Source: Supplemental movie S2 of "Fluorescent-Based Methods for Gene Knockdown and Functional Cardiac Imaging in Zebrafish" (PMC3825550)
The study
The authors inject zebrafish eggs with a morpholino (MO, an antisense oligonucleotide) against cardiac troponin T (tnnt2a), together with a control MO carrying the red fluorophore lissamine (Lis-MO) as a tracer of the injected amount. They then examine the hearts of the living embryos.

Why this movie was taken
It is one of three control movies (S1 to S3) for the set using the splice-blocking MO tnnt2a-MO1. The embryo, from the poorly pigmented nacre line, received 20 µM control MO, which has no target in the zebrafish genome; the methods give 50 µM Lis-MO as co-injected. It is filmed at 60 h post-fertilization. Single panel, greyscale bright field on an inverted microscope, focused on the pericardial area (Fig. S1E); no fluorescence is shown, so grey levels report only transmitted light. There are 117 frames; frame interval, duration, scale and this embryo's Lis-MO level are not stated for this movie.

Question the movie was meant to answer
What do the form and motion of the heart look like in an embryo given this dose of control MO?

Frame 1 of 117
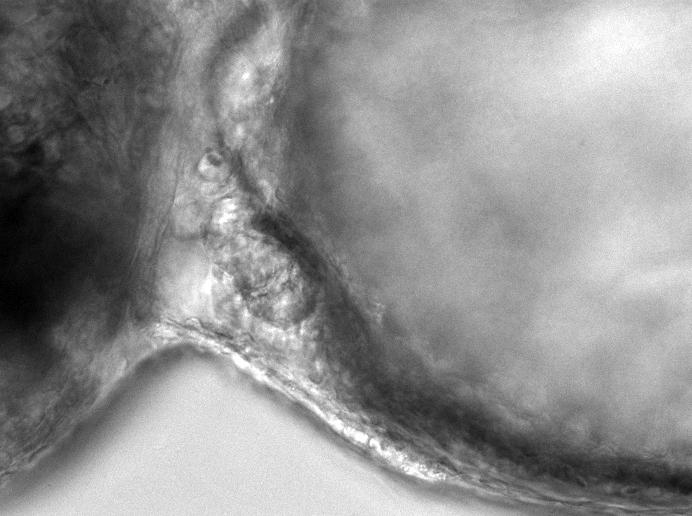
This is the embryonic zebrafish heart at 60 h, lying in the pericardial cavity between the head and the large yolk. By this age the heart tube has looped into two chambers: blood returning across the yolk enters the atrium, passes the atrioventricular canal into the ventricle, and leaves through the outflow tract toward the gill arches. Cardiomyocytes contract when calcium binds troponin C. Troponin T, the tnnt2a product, anchors the troponin complex to tropomyosin on the thin filament, and in other work its loss leaves a heart that forms but does not beat. The control MO has no zebrafish target, so this embryo tests whether injection itself disturbs heart form or motion.

The heart here sits compactly against the yolk, as a rounded, coarsely textured mass, probably a chamber wall with blood cells inside, although one still in transmitted light cannot separate the two or firmly identify the chamber. A smooth, clear pocket on its head side is probably pericardial fluid. The pericardial wall and overlying skin stay close to the heart rather than ballooning outward, so I see no gross oedema, the swelling common when circulation fails. A single frame cannot show contraction or its phase; the following frames must test that.

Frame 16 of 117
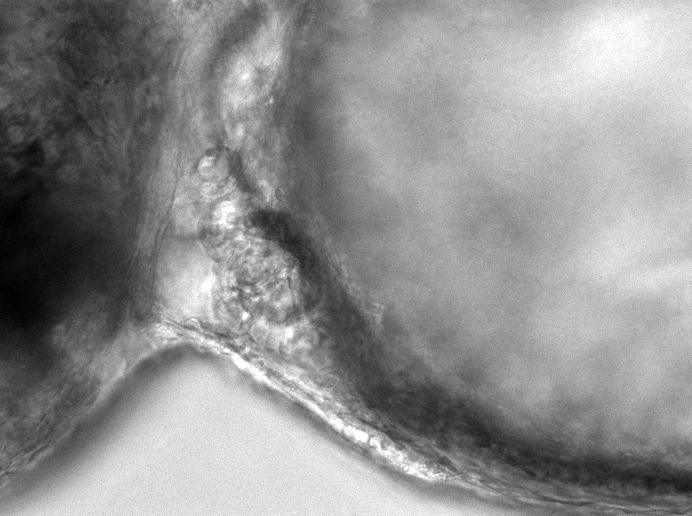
The heart is beating: it fills, empties and returns to a compact state within this interval. From its small starting form it lengthens toward the belly-side wall and is fullest around frame 9, when its edge turns smooth and taut and a notch separates two lobes. Speckles inside are probably blood cells. By frame 13 it has drawn in again, shorter by roughly a third, and it is still compact now. The compact mass in the first note was therefore near end-systole of the region in focus.

Next to the head-side lobe the clear pocket narrows as the heart swells and reopens as it shrinks, which supports its reading as displaced pericardial fluid. Beside the belly-side lobe the reverse happens: a blurred, cell-textured region advances into the pocket from about frame 9 to 16, as the heart in focus empties. It could be a second chamber, out of focus, filling as this part contracts, or slack pericardial tissue drawn into the freed space. Yolk and skin barely move, so this is not a body twitch.

Such shortening implies working thin filaments, with calcium and troponin switching myosin's access to actin on and off. The lobes may be the two chambers, or parts of one.

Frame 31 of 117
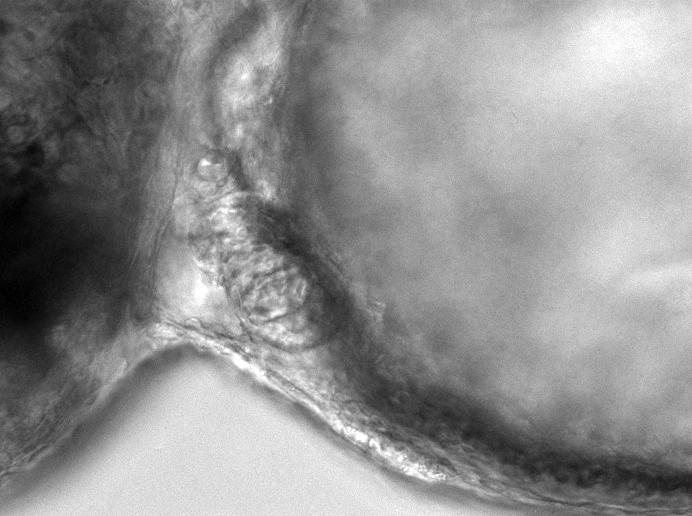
The heart completes a second full beat and starts a third, and the order of movement within the beat is now clearer. The belly-side part widens first and is longest around frames 21–22, with a taut, smooth wall. The head-side lobe swells almost with it, but stays round a frame or two longer, at frame 23, when the belly-side tip is drawing back. By frame 26 both are small, and the belly-side part is refilling now. A contraction wave running from the belly-side part to the head-side lobe would produce this lag, as when pacemaker cells at the inflow end fire first.

The lag is short for two chambers, because in a zebrafish heart the ventricle fills as the atrium contracts. The blurred region beside the pocket alternates much more strongly: it collapses around frames 17–20 as the heart in focus fills, then swells again as it empties. The two lobes may therefore be parts of one chamber, with the other out of focus, and I cannot yet say which is which.

Fullness near frames 9 and 21–22, and frame 31's likeness to 19, suggest a steady rhythm of 12 to 13 frames. Without the frame interval, this gives no heart rate. Neither pumping nor rhythm looks grossly disturbed in this control.

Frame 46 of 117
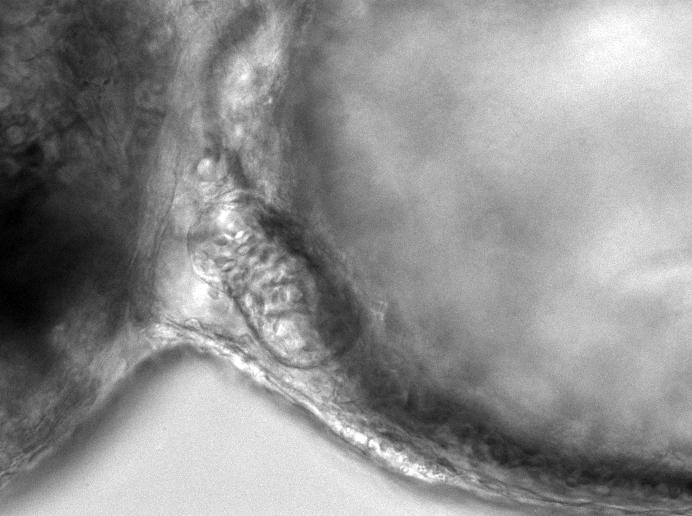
The heart completes a third full beat and fills again, so the rhythm holds: the belly-side part is fullest near frames 34 and 46, after 9 and 21–22. By frame 36 its tip has drawn back while the lobe nearer the head is still rounded, and by frame 39 the whole heart in focus is compact. It stays small through frame 41, then lengthens again. The repeated short lag supports a contraction wave travelling toward the head-side lobe, though I still cannot name the chambers.

At full stretch the wall thins to a fine, taut line and rounded bodies stand out inside, most likely blood cells. Calcium has presumably been cleared from the cardiomyocytes by then, letting troponin and tropomyosin block myosin so that the relaxed wall yields to inflowing blood.

While this part is small, streaky, cell-sized texture fills the space beyond its tip, and the blurred region beside the pocket bulges, with a bright edge at frames 39–41. Both give way when the heart refills. Blood collecting in the inflow or in a chamber out of focus would do this; tissue uncovered by the retreating wall remains possible. Relaxation, like contraction, looks intact in this control.

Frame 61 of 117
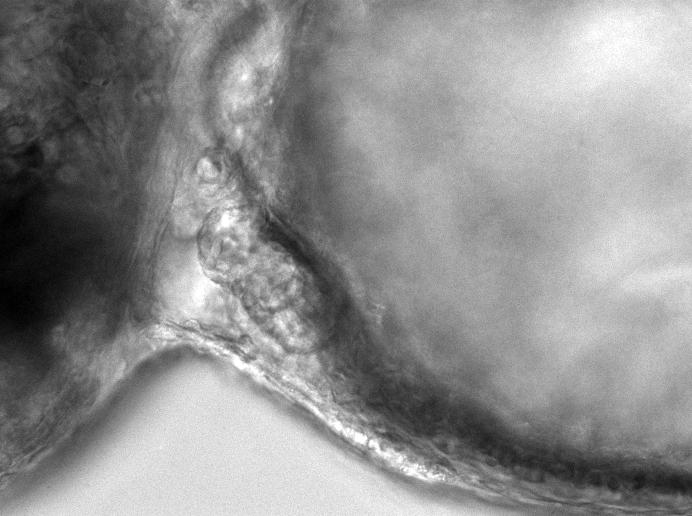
The heart completes its fourth full beat in view and has begun to empty again, in the same order. From its long, taut state, the belly-side part draws back by frame 49 while the lobe nearer the head is still round. Both are small by frame 53; the belly-side part then refills to full length around frame 59. Now its tip is retreating and the head-side lobe is round again, matching frame 48 thirteen frames earlier. Blood may pass from one lobe to the other, but its direction cannot be followed here; in other zebrafish hearts much of it flows back through the atrioventricular canal before valves form [PMC2773122].

A curved, ring-like boundary lies inside the belly-side part when it is full, with packed, streaky blood cells around it and a clearer zone toward the tip. It flattens to a crease as the wall shortens, around frames 50–53, and rounds out again by frames 57–59. Because it persists through the beat, it is probably a structure of the heart, such as an inner fold, a narrow passage between compartments or an overlapping wall, rather than the front of incoming blood. The repeated full contraction and relaxation again argue against a gross effect of the control MO on pumping.

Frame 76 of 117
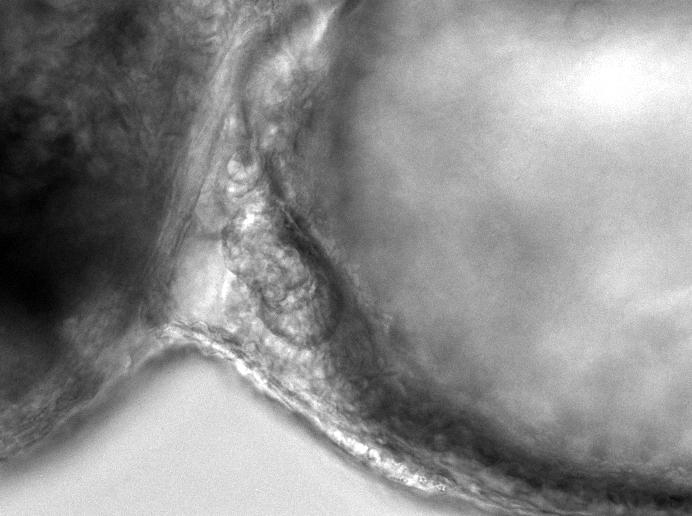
The heart completes a fifth full beat and is emptying again when, between frames 75 and 76, the front of the body suddenly lurches. The heart is smallest near frame 66, refills to a taut, long state by frame 72, and by frame 73 its tip starts to draw back while the head-side lobe is round, thirteen frames after the same phase at 60. Streaked contents at frames 69 to 71 fit blood cells moving fast during filling; at frame 73 separate dark specks stand out in the head-side lobe, probably newly arrived cells.

The lurch is uneven. Tissue above the heart swings toward the yolk and the skin under the head rises, while the skin over the yolk slides headward; the angle between them, below the heart, hardly moves and acts like a hinge. Drift of the whole embryo would not do this, so skeletal muscle probably contracted and swung the head. The heart, now drawing in, keeps its expected phase, which fits a pacemaker rhythm generated within the heart itself.

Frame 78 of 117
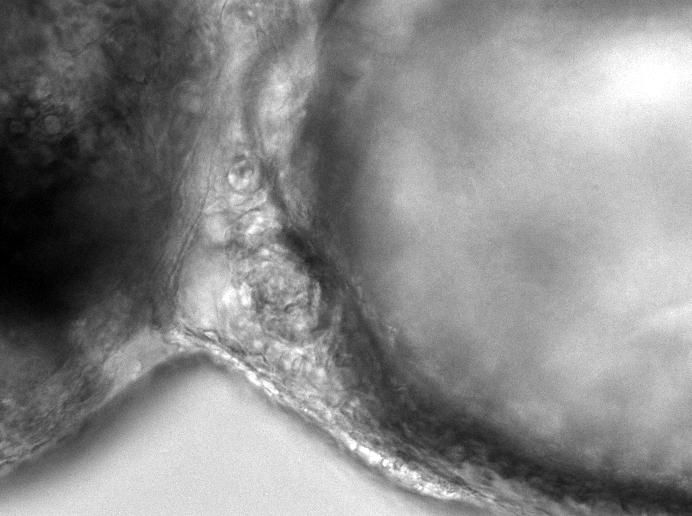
The heart finishes emptying in its sixth beat while the embryo is still moving. The speckled mass shortens from its longer outline at frame 76 to a compact, rounded one at 78, a beat after the small state near 66. The pacemaker's rhythm, and the calcium-triggered contraction it drives, therefore appear to continue through the body movement without an obvious pause or extra beat.

The movement has changed character: the skin angle below the heart, still at frame 76, swings headward at 77 and back toward the yolk at 78, the yolk's shading changes, and rounded cell-like bodies come into focus in the head and next to the heart's head-side end. The embryo has probably tilted or rolled as skeletal muscle contracted first one way and then the other, although passive rocking in the mount is also possible. Because the focal plane now cuts different tissue, part of the heart's change in outline may come from the tilt, so this beat is a poor one for judging how strongly it contracts.

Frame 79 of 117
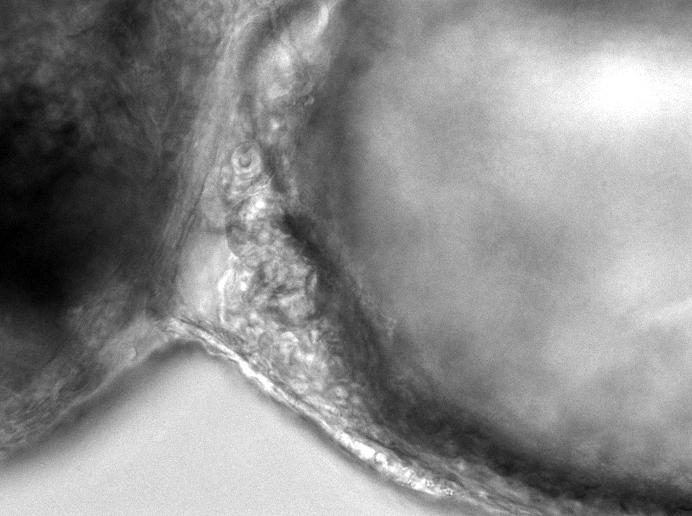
The embryo is still moving, while the heart sits at the compact, emptied end of its sixth beat. One frame is too short to show whether refilling has begun; by the rhythm so far, it should be just starting. The skin below the head and the ringed body at the heart's head-side end have shifted upward together by a similar small amount, but the skin farther along the yolk has hardly moved. The tissue is therefore bending or tilting rather than simply drifting, probably still from the skeletal-muscle contraction, although recoil or slippage in the mount would look similar.

The rounded bodies in the head blur out, while a crisp, bright edge faces the clear pocket beside the heart. An edge like this appeared at the emptied phase of earlier beats, when the body was still, so it belongs to the heartbeat and was not created by the tilt. It bounds the region that swells as the heart in focus empties, perhaps a chamber filling out of focus or pericardial tissue drawn inward. The pocket persists on the head side, as expected for pericardial fluid around an emptied heart.

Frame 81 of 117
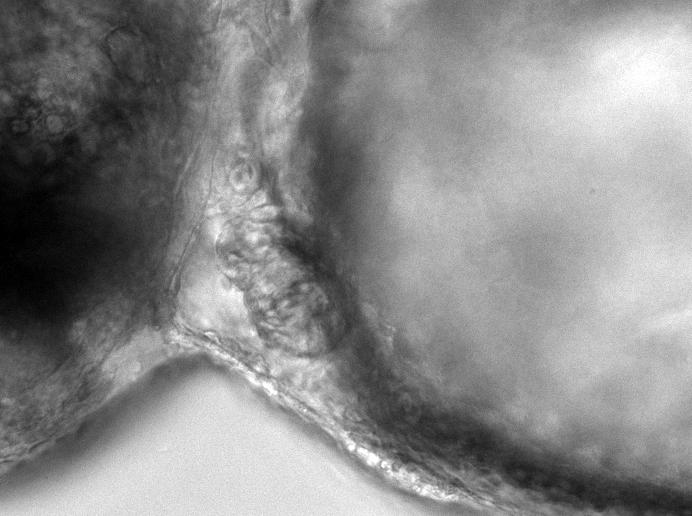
The heart refills in its next beat, on schedule, while the embryo is still moving. The belly-side part is a compact, speckled mass at frame 80, and by 81 it has lengthened to a blunt, rounded tip with streaked contents, a filling phase last seen at frames 68–69. Calcium has presumably been cleared from these cardiomyocytes, so the relaxing wall yields as blood enters; the streaks are probably moving blood cells. The pacemaker rhythm therefore carries through the disturbance with no visible missed beat.

The body swings again: the skin below the head and the heart move back toward the yolk and belly side, and rounded cells in the head return to focus. The clear pocket has not yet narrowed beside the head-side lobe, as expected this early in filling. The crisp edge that faced the pocket at frame 79 is gone, and in earlier beats too it vanished as refilling began. The region behind it thus gives way just as the heart in focus fills, which would suit a chamber emptying into it, or slack tissue pushed aside.

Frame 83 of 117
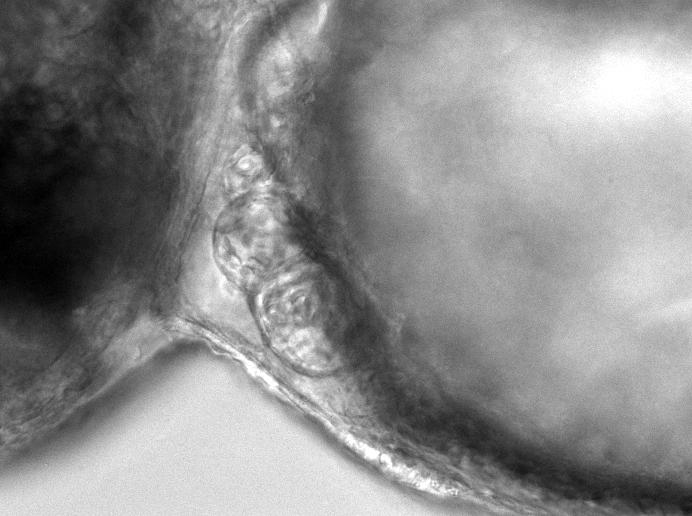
The heart fills almost to its long, taut state, reaching at frame 83 the phase seen at frames 70–71, so the rhythm holds through the body movement. The speckled mass of frame 81 resolves by frame 82 into two rounded lobes with a notch between them, and both have smooth, stretched walls by 83. The cardiomyocytes have therefore relaxed and yielded to incoming blood. The ring-like inner boundary is back inside the belly-side wall, around packed contents that are probably blood cells. Its return at this phase in a tilted view favours a real structure, though not which one.

The skin below the heart swings toward the yolk at 82 and headward again at 83, repeating the swing of frames 78–79, while the rounded cells in the head fade out again. The body is therefore rocking, probably through alternating muscle contractions, and part of the clearer heart outline is focus. The ringed body at the heart's head-side end now looks broader, with rounded contents. It may be the outflow tract holding blood cells, but the changing section could also explain this.

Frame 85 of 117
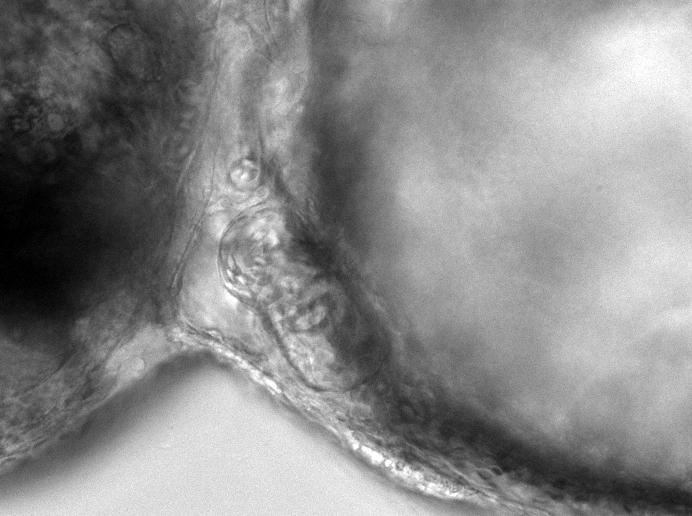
The heart is at its fullest, at frames 84–85, one beat after its longest state at 72. The belly-side tip is stretched and the head-side lobe is round with a smooth wall, so the contraction that follows has barely begun. At frame 84 dark streaks span the notch between the lobes, and by 85 speckled contents are almost continuous across it, as expected if blood cells move through a broad opening; their direction is not clear. With the still beats, this timing gives a beat slightly longer than 12 frames and no sign that the movement has slowed the pacemaker.

The embryo swings toward the yolk and belly side once more, as at 78 and 81–82, and rounded head cells return to focus. The swing now recurs about every four frames, roughly three times per heartbeat. Alternating trunk-muscle contractions, as in attempted swimming, are the likeliest cause, although faster strokes could look this slow if frames are widely spaced, and rocking of the mount is possible. The ringed body is again one compact circle, so its broadening is weak evidence for a blood-filled outflow tract.

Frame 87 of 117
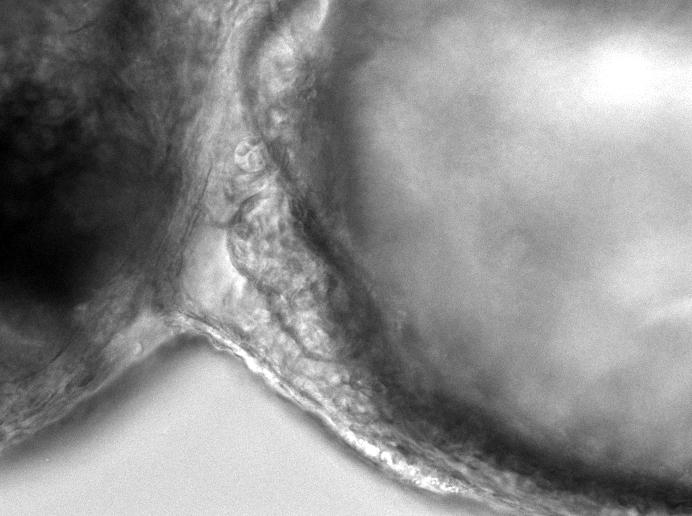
The heart is emptying: the belly-side compartment narrows first, by frame 86, while the head-side lobe still has a rounded wall, and by 87 that lobe has shrunk too. The clear pocket beside the lobe widens again, consistent with pericardial fluid taking up the space. This order fits a contraction passing from the belly-side part to the head-side lobe. Frame 87 matches frame 74, a beat earlier, so no beat has been missed.

The body swings headward between frames 86 and 87, the return half of the same rocking movement: skin, ringed body and heart move together, the head cells blur, and a curved boundary becomes clearer along the yolk. Alternating skeletal-muscle contraction probably continues. The heart's taut outline gives way to an even, cobbled texture, which may be packed blood cells or contracted wall seen face-on. Because the section changed, this beat cannot show how strongly the heart contracts.

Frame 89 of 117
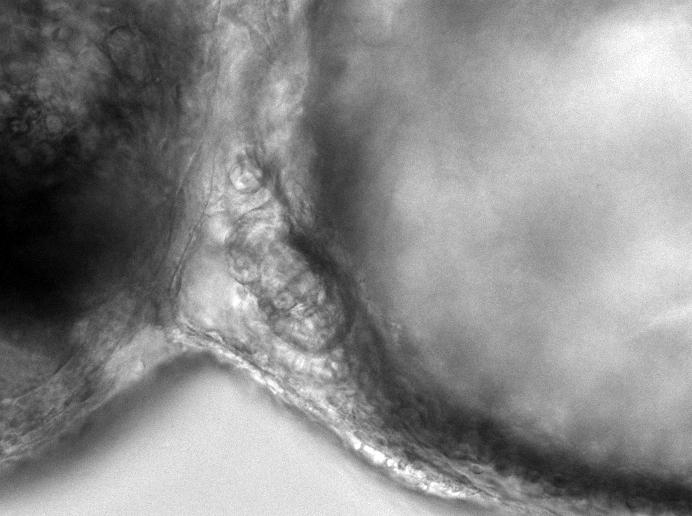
The heart is nearly compact, still drawing in toward the end of this beat, at the phase seen at frames 63–64 and 76. The belly-side tip retreats toward the ringed body, leaving a blunt, dark-edged mass. Cardiomyocytes in this region are still shortening, with calcium bound to troponin. Rounded bodies stand out more individually inside the mass, one a ring with a central dot, as expected of a nucleated zebrafish blood cell; a contracted wall cell seen face-on could look similar. Their sharpness may come from slower movement late in emptying, although the changing focus also helps. Bright, rounded texture spreads beyond the tip, as in earlier beats, perhaps blood cells waiting to enter.

The body swings back again: skin below the head and the ringed body move toward the belly side, and head cells refocus, while the yolk farther back barely shifts. This is the fourth such swing at about four-frame spacing, so a repeating muscle rhythm is likelier than one twitch with recoil. The heart's slower rhythm persists independently of it.

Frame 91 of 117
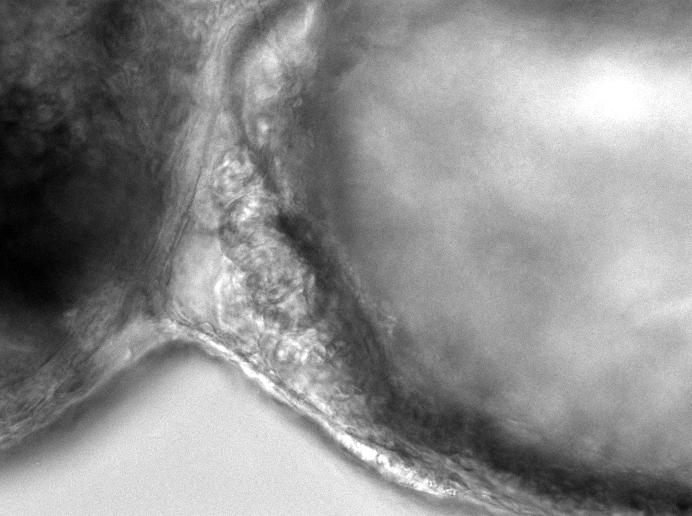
The heart goes on shortening into its compact state, at frame 90 the phase seen at 77, so the pacemaker and the contraction it triggers still appear to be on schedule. By the rhythm so far it should be smallest about now, with refilling still to come, and frame 91 shows no lengthening.

The body swings headward once more between frames 90 and 91: skin and heart move, the head cells blur and the boundary along the yolk sharpens, while the yolk farther back moves much less. This keeps the four-frame spacing of the earlier swings, which makes alternating skeletal-muscle contractions likelier than separate random twitches.

The dark-edged tip gives way to cobbled texture, partly because the section has changed. A bright, curved edge faces the pericardial pocket, faintly present at 90 and clear at 91. It returns at the emptied phase, as at 79 and in the still beats before, so it is tied to the heartbeat. A chamber out of focus, filling while this part is contracted, would explain it; pericardial tissue drawn in beside the emptied heart would also do so.

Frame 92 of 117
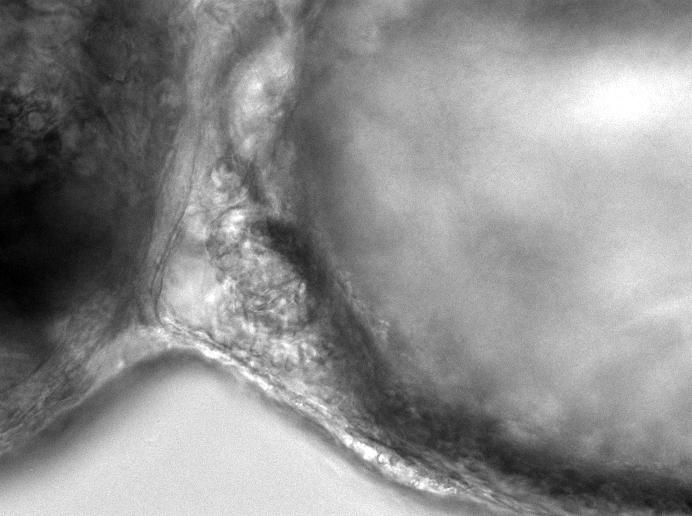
The embryo is still moving, and the heart remains small and compact, at the turning point of the beat seen near frames 66–67 and 79. The belly-side part has not clearly lengthened. Dark and bright streaks now cross its speckled contents, as at frames 55 and 67 just before it lengthened. They could be blood cells starting to move in as the cardiomyocytes relax, but folds of contracted wall or movement blur would look similar.

The skin angle below the heart and the heart itself shift headward, farther than in any of the earlier swings, while tissue far along the yolk stays almost still. The regular rocking has therefore given way to a larger displacement, probably a stronger bend by skeletal muscle. Head cells refocus this time without a swing toward the yolk, which suggests that the embryo is also rolling.

The bright edge facing the pericardial pocket has mostly faded. In the still beats it faded as refilling began, so filling may be starting, although the new section could hide the edge too. The clear pocket persists on the head side, as expected around an unfilled heart.

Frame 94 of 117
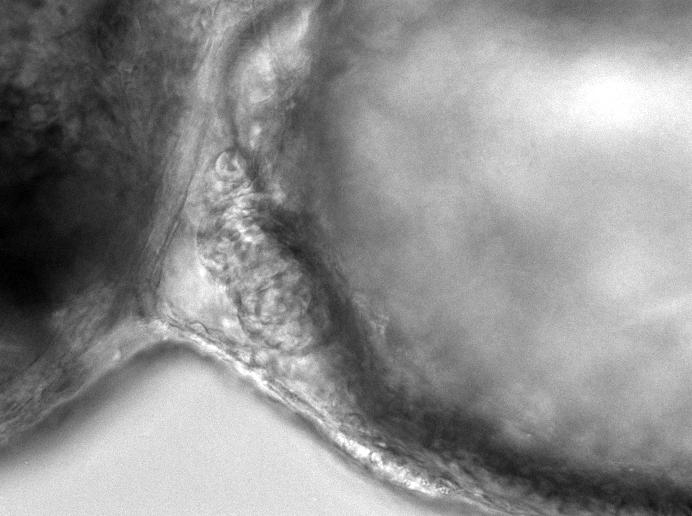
The heart is now refilling. By frame 93 the belly-side part has a rounded, dark-edged tip packed with curved streaks, and by 94 it reaches further toward the belly-side wall, with a shallow notch between it and the head-side lobe, as at frame 81 a beat earlier. The cardiomyocytes have probably cleared their calcium, so the relaxed wall yields to returning blood. The streaks crossing the heart at 92 may then have been blood cells starting to enter, though folds of contracted wall are not excluded.

The pocket beside the belly-side part clears as the bright-edged region there disappears, the same exchange seen in the still beats. The embryo is still tilting: between 93 and 94 tissue beside the ringed body swings toward the yolk while the skin below the heart stays displaced headward, and the ringed body sharpens into a ring again. The exact degree of filling is therefore uncertain, but its timing shows the pacemaker rhythm persisting through another body movement.

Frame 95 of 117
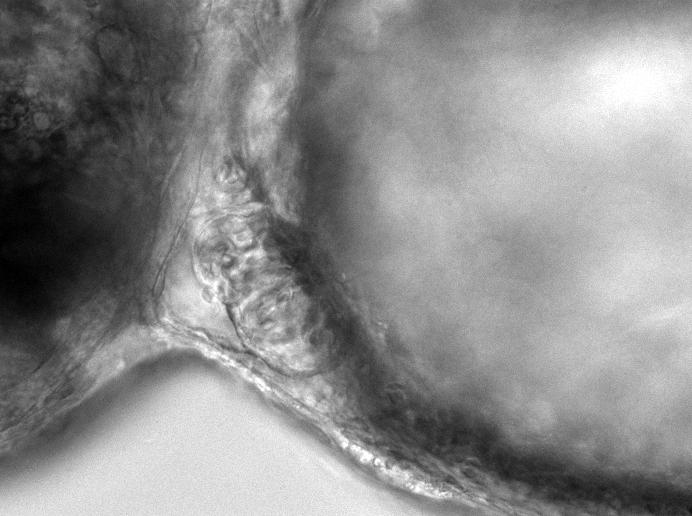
The heart is nearly full, at a phase between those of frames 82 and 83 a beat earlier, so the rhythm still holds. The belly-side wall, blurred at 94, is now a smooth, thin line sweeping around the tip, as expected when relaxed cardiomyocytes are stretched by incoming blood. Inside, fine mottling gives way to larger rounded and streaked bodies lying across the heart, probably blood cells in motion, although sharper focus also makes them clearer.

The head-side lobe now shows a thin rim separate from its contents, most simply the myocardium. Small rounded bodies sit on the outer side of the notch, as they did during filling at frames 7, 57 and 71, so they are a lasting part of this place rather than a product of tilt. They may be bulging wall cells, or the proepicardium, which in other embryos is visible on the pericardial wall beside the atrioventricular junction from about 50 h [PMC4048602]; shape alone cannot decide.

The skin below the heart swings sharply back toward the yolk, the ringed body loses its clean ring, and head cells sharpen. Part of the newly visible wall is therefore a change of section.

